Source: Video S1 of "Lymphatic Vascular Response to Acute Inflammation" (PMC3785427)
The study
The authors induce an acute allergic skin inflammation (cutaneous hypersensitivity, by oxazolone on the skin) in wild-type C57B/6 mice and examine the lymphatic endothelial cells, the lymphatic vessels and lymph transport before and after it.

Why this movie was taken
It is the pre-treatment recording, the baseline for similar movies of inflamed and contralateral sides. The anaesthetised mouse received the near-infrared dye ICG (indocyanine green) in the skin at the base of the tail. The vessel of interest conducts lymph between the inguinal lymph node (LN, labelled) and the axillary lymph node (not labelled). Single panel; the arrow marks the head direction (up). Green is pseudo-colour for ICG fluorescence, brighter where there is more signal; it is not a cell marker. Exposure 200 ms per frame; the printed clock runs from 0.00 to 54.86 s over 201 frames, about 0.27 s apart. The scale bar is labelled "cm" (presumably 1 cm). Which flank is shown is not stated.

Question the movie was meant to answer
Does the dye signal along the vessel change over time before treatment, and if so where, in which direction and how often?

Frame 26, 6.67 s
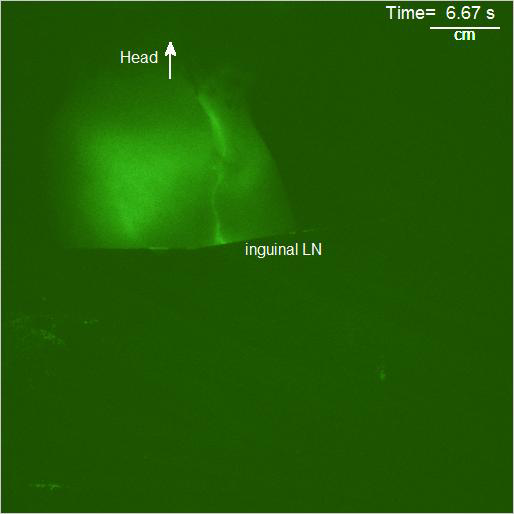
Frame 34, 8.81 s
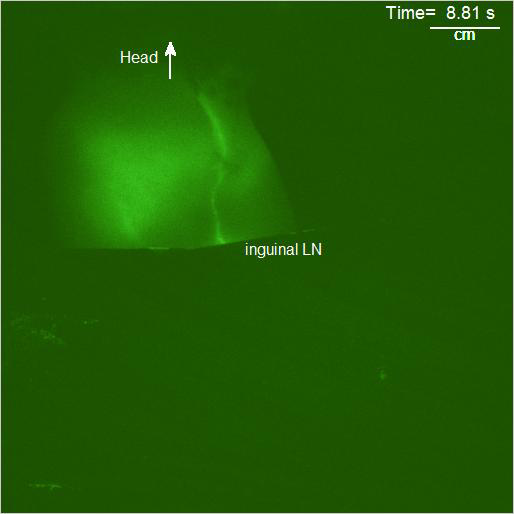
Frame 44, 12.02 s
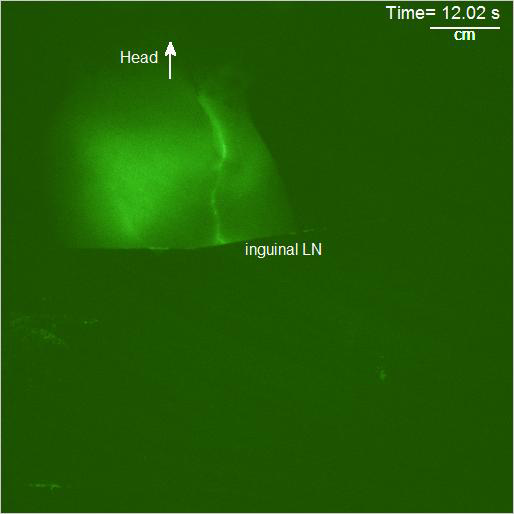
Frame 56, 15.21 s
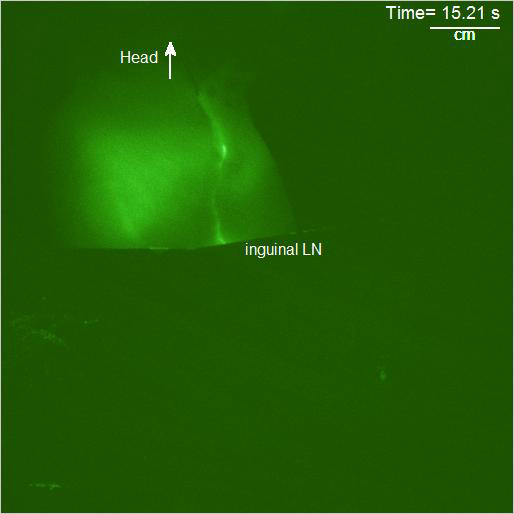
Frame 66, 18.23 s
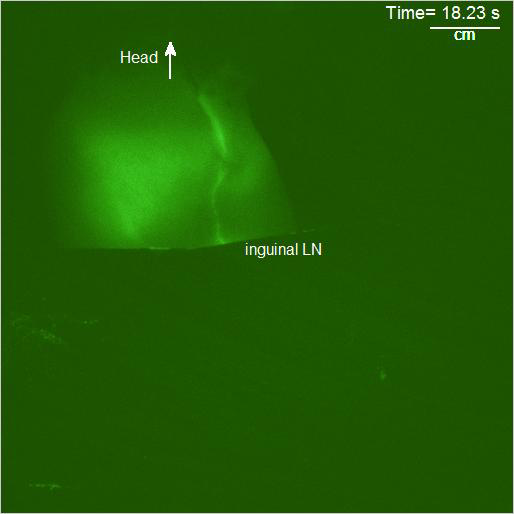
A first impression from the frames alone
The headward segment seems to contract once per delivery it receives, not once per nodal stroke, and the pulse pauses at the junction. Seen, using times already in the notes: deliveries across the junction near 3.6, 11.5, 19, 26.5, 32.7, 39 and 46.5 s are each followed by one headward emptying, starting near 5.4, 13.6, 20.2, 30, 34.7, 42.3 and 48.3 s. The delays run from about 1 to 3.5 s. The second nodal stroke (about 6.3 s) delivered nothing across the junction, and no headward emptying is identified between about 7 and 13.6 s. Fronts on either side cross about 5 mm in 1 to 1.5 s, but the headward squeeze starts well after the lymph arrives and with a variable wait. Established: stretch from filling influences lymphatic muscle pacing. Inference: one contraction wave does not run through the junction; the headward segment has its own pacemaker, which filling probably triggers or advances. The skipped beat after the failed delivery works as a natural test. Caveats: it is a single event, and a squeeze of a poorly filled segment could be invisible.

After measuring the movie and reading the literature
Neighbouring lymph vessel segments beat out of step
In one untreated mouse, the stretch of lymph vessel nearer the head emptied once after each of seven loads of lymph it received, after a variable wait, but the recordings do not show that the arriving lymph is what sets off the squeeze.

A lymph-collecting vessel is a chain of small pumps separated by valves. The first reader proposed that in this untreated mouse the headward pump squeezes once for each load it receives, because filling sets it off, and that it skipped a beat when one load failed to arrive. The decisive tests, recording muscle activity and blocking inflow, cannot be made from dye movies; the cause is untested.

The pattern itself is seen. With breathing frames removed and background subtracted, loads cross the junction near 3.7, 11.6, 19.0, 26.3, 33.1, 39.0 and 46.6 s. In 7 of 7 cases one headward emptying follows, near 6.1, 14.0, 20.4, 30.4, 35.2, 42.5 and 49.3 s. The wait is 1.4 to 4.1 s, or 1.0 to 4.7 s by a second measure. No emptying starts between 7 and 13.4 s, and the upper part held enough dye for one to be seen.

The argument for triggering is weaker. The supposedly failed load was parked in the bend for about 5 s and crossed with the next one. The gap called a skipped beat is 7.9 s, while the longest, 10.0 s, contains an on-time delivery. One emptying per filling is partly guaranteed, since a segment must refill before it can be seen to empty again. Delays this tight arose in 3-40% of simulations of independent pumps, depending on assumptions. This neither shows nor excludes a weak influence of filling.

Other movies agree on separate timing in 2 of 3 opened; the third was not scored. In S4, the contralateral side, an upper stretch was full by 9 s but squeezed only at 17 s, missing one of seven lower beats. In S3, a recovering vessel, the lag between neighbouring stretches changed from about 5 s to almost none. Filling is thus not a prompt, obligatory trigger in S4. Within the untreated segment, emptying ran headward in 4 of 7 events and was almost simultaneous in 3.

The source paper describes forward, peristaltic filling and emptying, and the passages read do not mention separate timing. Its Figure S2, Mouse 1, is very probably this recording from 16.4 to 37 s, because breathing marks and nodal peaks coincide. It plots deliveries and the waiting tip but omits most of the headward segment and the parked load.

The nearest paper opened, PMC12148206, already states variable entrainment of neighbouring pumps, and PMC5147819 models stretch-sensitive triggering. I conclude that the pause and separate timing are real and ordinary (about 75%). What is new is limited to seven delays in one mouse.

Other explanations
1. Filling triggers or advances each headward contraction (the reader's view); about 20% as the dominant cause, more as a weak influence. FOR: 7 of 7; delay SD smaller than interval SD; long and short intervals alternate (serial correlation -0.67, only six intervals). Independent-pacing simulations gave one-to-one alternation in 23-47% and alternation with delays this tight in 3-17%; with half-rise times 14-55% and 3-40%. The result therefore depends on the assumed regularity and the timing measure, and the test was chosen after seeing the data. AGAINST: a segment must refill before it can be seen to empty, so one-to-one is partly built in; a 10 s gap despite delivery; the filled S4 stretch that waited 8-9 s.

2. One contraction wave passing through with a delay at the junction; under 10%. AGAINST: lag from nodal stroke 0.5-6.1 s; 3 of 7 emptyings nearly simultaneous along the segment. The 4 of 7 that run headward would fit a wave within the segment.

3. Reverse cause: the headward segment's cycle sets deliveries, by relaxing or by holding the valve shut; about 20% as a contributor. FOR: the tip empties at 16.6 and 23.6 s as the region above refills. AGAINST: deliveries usually follow arrival of a bolus in the bend.

4. Breathing, movement or display artefact; under 3%. Breathing frames were masked and no breathing phase was detected.

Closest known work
PMC12148206 (nearest; opened in passages): isolated rat mesenteric lymphatics of 3-4 valves. States as established a variable degree of entrainment between adjacent lymphangions, that pressure drives contraction and shifts the pacemaking site, and that waves run both ways; cites in vivo mouse popliteal (93% retrograde) and rat mesenteric (50:50) work. Same: partial entrainment, pressure dependence. Differs: isolated vessel, diameter rather than dye.

PMC5147819 (opened in passages): model in which each segment contracts independently, wall stretch makes it more sensitive to triggering, and it can synchronise with weak periodic input. Same: the proposed mechanism, with variable latency. Differs: theory.

PMC10692214 (opened in passages): model; its introduction says one lymphangion may contract while its neighbour is in diastole, citing Zawieja 1993. Same: the uncoupled state.

Abstracts only: PMC6456495 (entrainment by oscillating shear); PMC12632312 (rate rises more than tenfold with pressure); PMC7600536 (connexin45 coupling).

What is left as new: only the numbers for this vessel, seven delivery-to-emptying delays in one mouse, and one load held in the bend.

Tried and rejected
Breathing as the driver: no phase locking found. Skipped beat as a natural test: rejected, since a longer gap follows an on-time delivery. Lost second stroke: rejected, the dye is held in the bend then released. Invisible contraction at 7-13 s: unlikely for the upper part, not excluded for the lowest part. My own earlier reading that three emptyings start at the headward end: withdrawn, half-fall times show them nearly simultaneous. Tight delays as proof of triggering: not robust to the timing measure. S2 not scored. Ten literature searches found no dye study giving these delays; the search covers only titles and abstracts of openly licensed papers.

